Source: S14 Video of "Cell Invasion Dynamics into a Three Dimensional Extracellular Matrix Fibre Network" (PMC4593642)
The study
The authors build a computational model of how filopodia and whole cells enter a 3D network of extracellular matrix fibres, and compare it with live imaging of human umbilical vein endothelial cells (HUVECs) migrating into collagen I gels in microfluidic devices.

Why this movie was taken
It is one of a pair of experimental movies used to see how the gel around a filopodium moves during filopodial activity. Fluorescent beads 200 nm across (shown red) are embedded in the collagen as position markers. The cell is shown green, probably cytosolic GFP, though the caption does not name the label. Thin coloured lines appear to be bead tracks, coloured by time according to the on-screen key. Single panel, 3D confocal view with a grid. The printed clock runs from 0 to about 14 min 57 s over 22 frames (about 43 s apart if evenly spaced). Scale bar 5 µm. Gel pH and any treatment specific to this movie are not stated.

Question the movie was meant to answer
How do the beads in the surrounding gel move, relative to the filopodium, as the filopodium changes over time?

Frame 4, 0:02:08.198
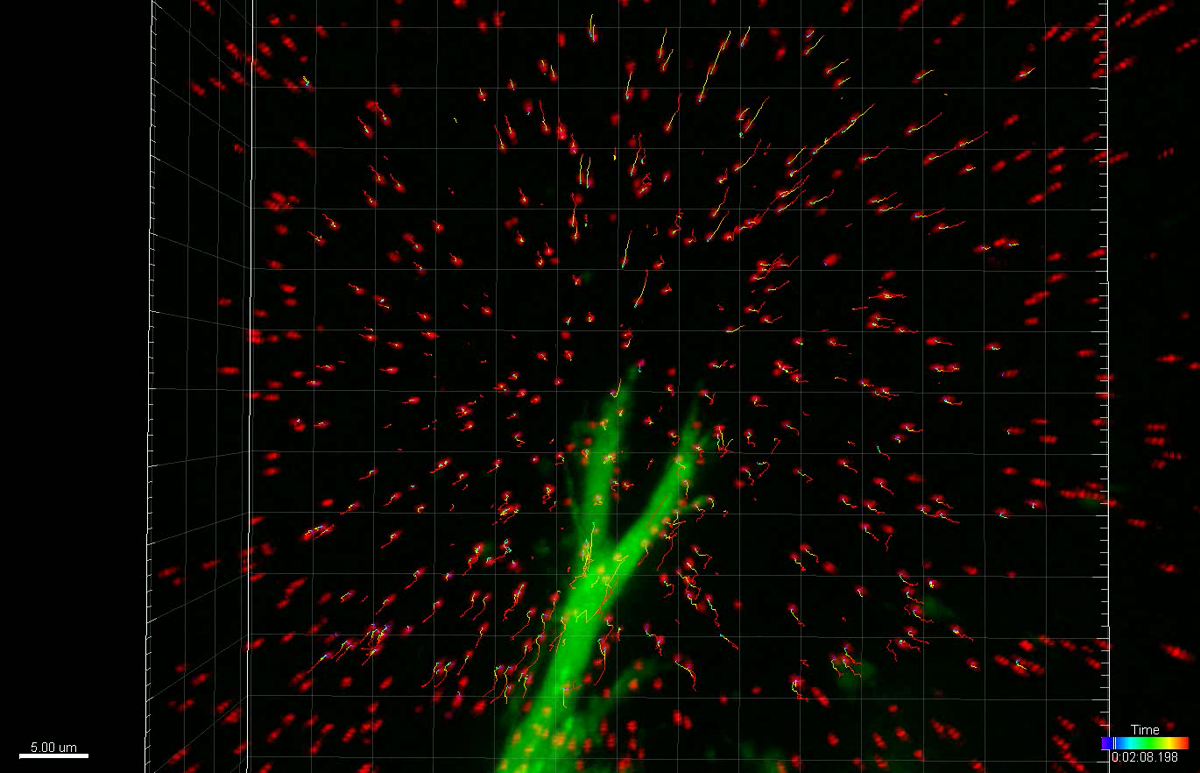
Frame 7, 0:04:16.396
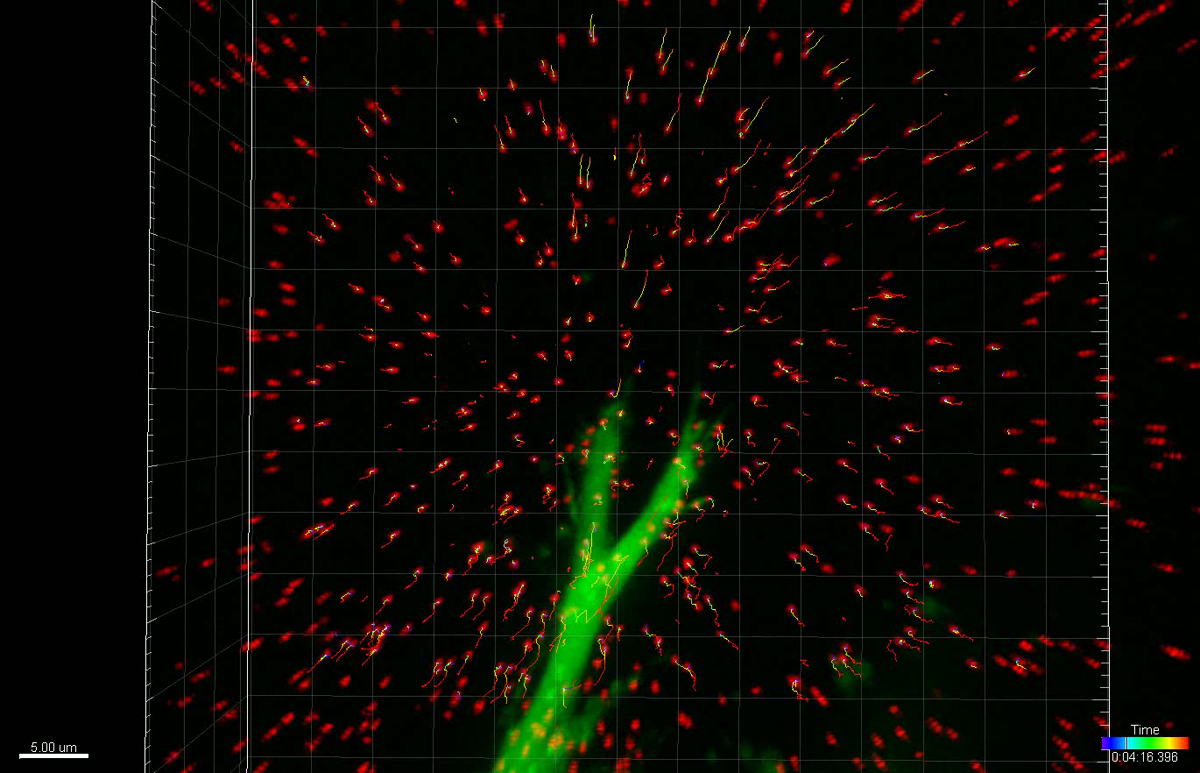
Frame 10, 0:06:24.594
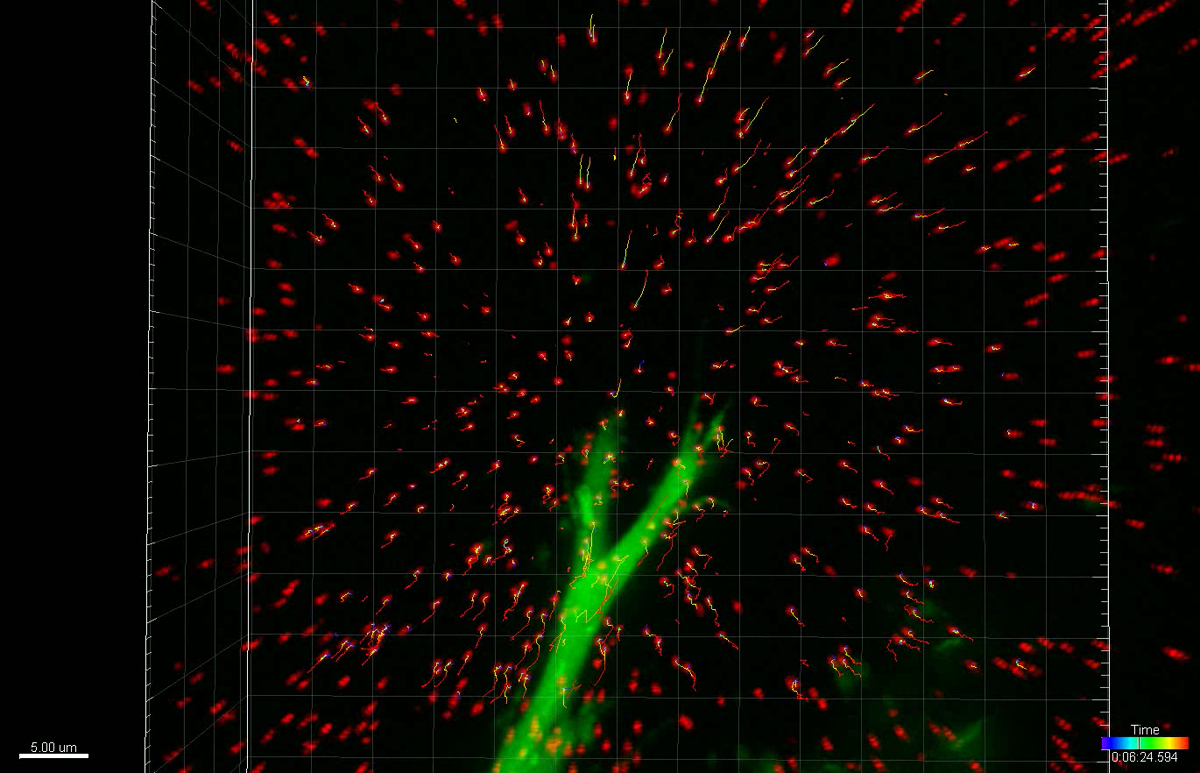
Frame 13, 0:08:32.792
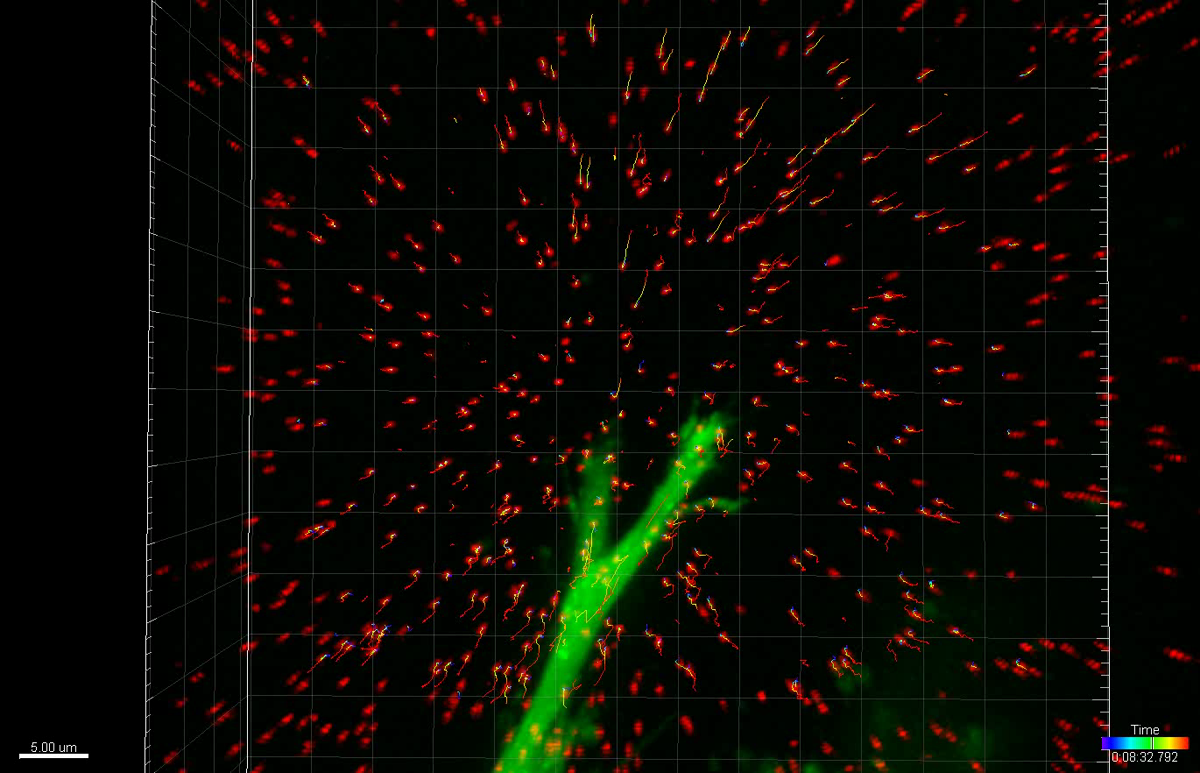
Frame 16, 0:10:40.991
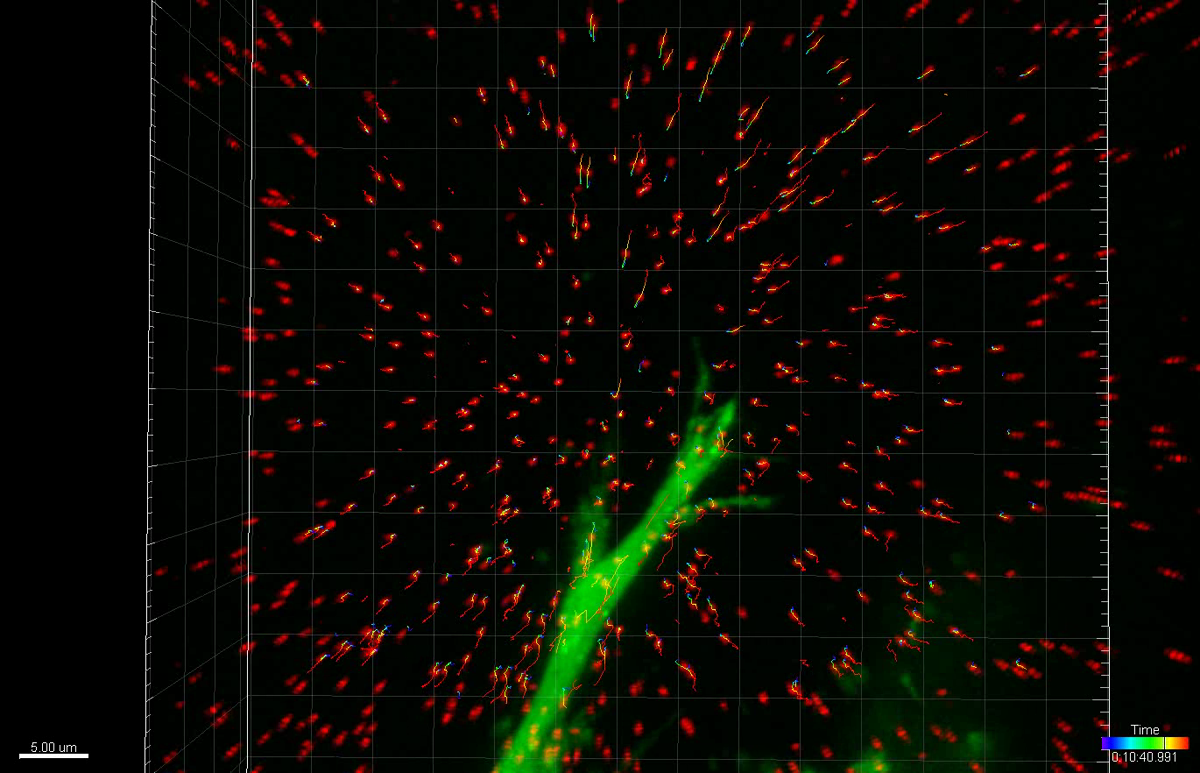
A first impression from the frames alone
A narrow line of gel is pulled cellward, held, then recoils with no clear loss over distance, while interspersed beads stay nearly still. Earlier measurements on the frames gave about 0.4 µm of cellward motion by frame 7, a hold, then a median forward recoil of about 2.2 µm that does not fade over about 20 µm. Displacement around a point pull in a uniform elastic medium should decay with distance. Fibrous collagen is known to carry force far along aligned fibres. I infer that the left branch was attached to one taut fibre or bundle, so the cell was mechanically sensing a narrow line rather than a surrounding zone. Fibres are not labelled, and the still beads may simply lie at other depths.

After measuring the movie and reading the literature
Retracting cell arm releases a fan of gel
In one movie of one cell, as an arm shrinks away the collagen ahead springs forward across a widening fan, not a narrow line, and beads that move do so about as far at 25 micrometres as near the tip; a second movie showed normal fading instead.

What cannot be tested comes first. The movie gives no bead depths and no fibres, so whether still and moving beads lie at the same depth, and what carries the force, stays open. Two checks came out against generality. In S13 gel motion fades with distance (rho -0.48 and -0.79, 36 beads), and in S1 a retracting filopodium moved 0 of 45 beads by more than 0.8 µm. Everything below concerns one branch of one cell.

That cell has two arms. The left shrinks and almost vanishes while the right thickens and grows side protrusions. I tracked 382 beads and removed a near-isotropic field-wide spread of about 2%, best read as focus drift or swelling seen in perspective (inference). The 32 moving beads ahead are drawn cellward about 0.5 µm by frame 7, held to about frame 10, then move forward about 1.8 µm from the trough. Control regions move 0.16 to 0.20 µm. The beads pass their starting positions, so the gel was probably under tension when the movie began (inference).

Among 29 movers, recoil shows no clear fading from 1.5 to 30 µm (slope -0.01, interval -0.33 to 0.27). Other cut-offs give -0.21 to 0.03, so a mild decline is possible, while a fall in inverse proportion to distance is outside every interval. Only 4 of 14 beads within 12 µm move, against 17 of 29 at 20-30 µm, so the near end rests on few beads.

The narrow line does not hold. The moving zone is about 15 µm wide at 20-28 µm ahead; in its centre beyond 13 µm, 16 of 17 beads move, and directions spread from about 4 µm ahead of the original tip. It is a fan. Still beads lie among movers near the tip. A small strained cone seen through about 16 µm of depth (estimated) would look so; so would a few separate force paths.

The most likely reading is that the shrinking arm released a broad tense sector. The timing fits, but cause is untested, and far beads recoiling slightly first do not fit simply.

The source paper says beads move away during retraction; the figures opened (Figs 5, 6, S1, S12) do not plot this fan. The nearest paper, PMC4763258, describes the same release, stronger near the protrusion. What is left as new is the lack of clear fading in a single event, which the sister movie does not repeat. I rate it a modest case of a known kind.

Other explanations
1. One taut fibre or thin bundle along the axis (first reader): 0.05. For: near-tip movers close to the axis between still beads. Against: movers about 15 µm wide at 20-28 µm with diverging directions.

2. A few branching force paths with still beads between them at the same depth: 0.15. For: bimodal near-tip motion; no clear fading. Against: nearly universal far motion in the core. Depth could equally explain the still beads; not testable here.

3. Pull or push from something beyond the upper edge: 0.1. For: motion undiminished at the edge, far beads earlier, and S13 fades where this does not. Against: vectors diverge from this branch's tip, and the same beads were first drawn cellward.

4. Perspective or focus drift: likely the cause of the roughly 2% field-wide spread, but 0.03 as the whole cause of the fan. I estimate 1.6% scale change per µm of depth, so 2 µm at the top edge needs roughly 6 µm of depth motion; no such fan at equal radius elsewhere.

5. Tracking or overlay artefact: 0.02. Beads are seen moving in the strip montage.

Remaining 0.05: other, including growth of the right branch.

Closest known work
Nearest: PMC4763258 (opened at passages). Endothelial sprouts in collagen with beads; names pull and release, beads moving radially away from a retracting lamellipodium. Same phenomenon. Differs: beads closer to the lamellipodium moved more, as in S13 here. Left as new: only the lack of clear fading among movers and the fan with mixed still beads near the tip, in one event.

PMC6472805 (opened at passages): displacement around cells falls less steeply than in a linear elastic medium; steeper in collagen than fibrin, averaged over four directions per cell. Same principle, but it still decays.

PMC6946139 (opened at passages): matrix displacement follows sprout protrusion retraction. Same coupling; no fan without decay in the passages read.

PMC9280074 (opened at passages): 2D model; sparse networks give asymmetric long-reach force chains. Theory for rival 2.

PMC3382645, PMC6478854 (not opened, abstracts): collagen displacement at hundreds of µm.

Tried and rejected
- Narrow-file geometry: rejected by lateral profiles.
- No-fading as a general feature: rejected, S13 fades and S1 shows no recoil.
- Mover cut-off: four values and no cut tested; no clear decay, but a mild decline is possible at 0.5 and 1.2 µm.
- In the 0-30° cone with no cut, motion rises with distance (rho +0.43, p=0.04, n=24); not claimed, as projection alone could produce it.
- Background: six choices; the right-only fit doubles the mover count and is poor.
- Bead depth: no usable proxy.
- Far-first timing: kept as exploratory.
- Searches on tethers, strain stiffening and ablation recoil gave nothing closer.

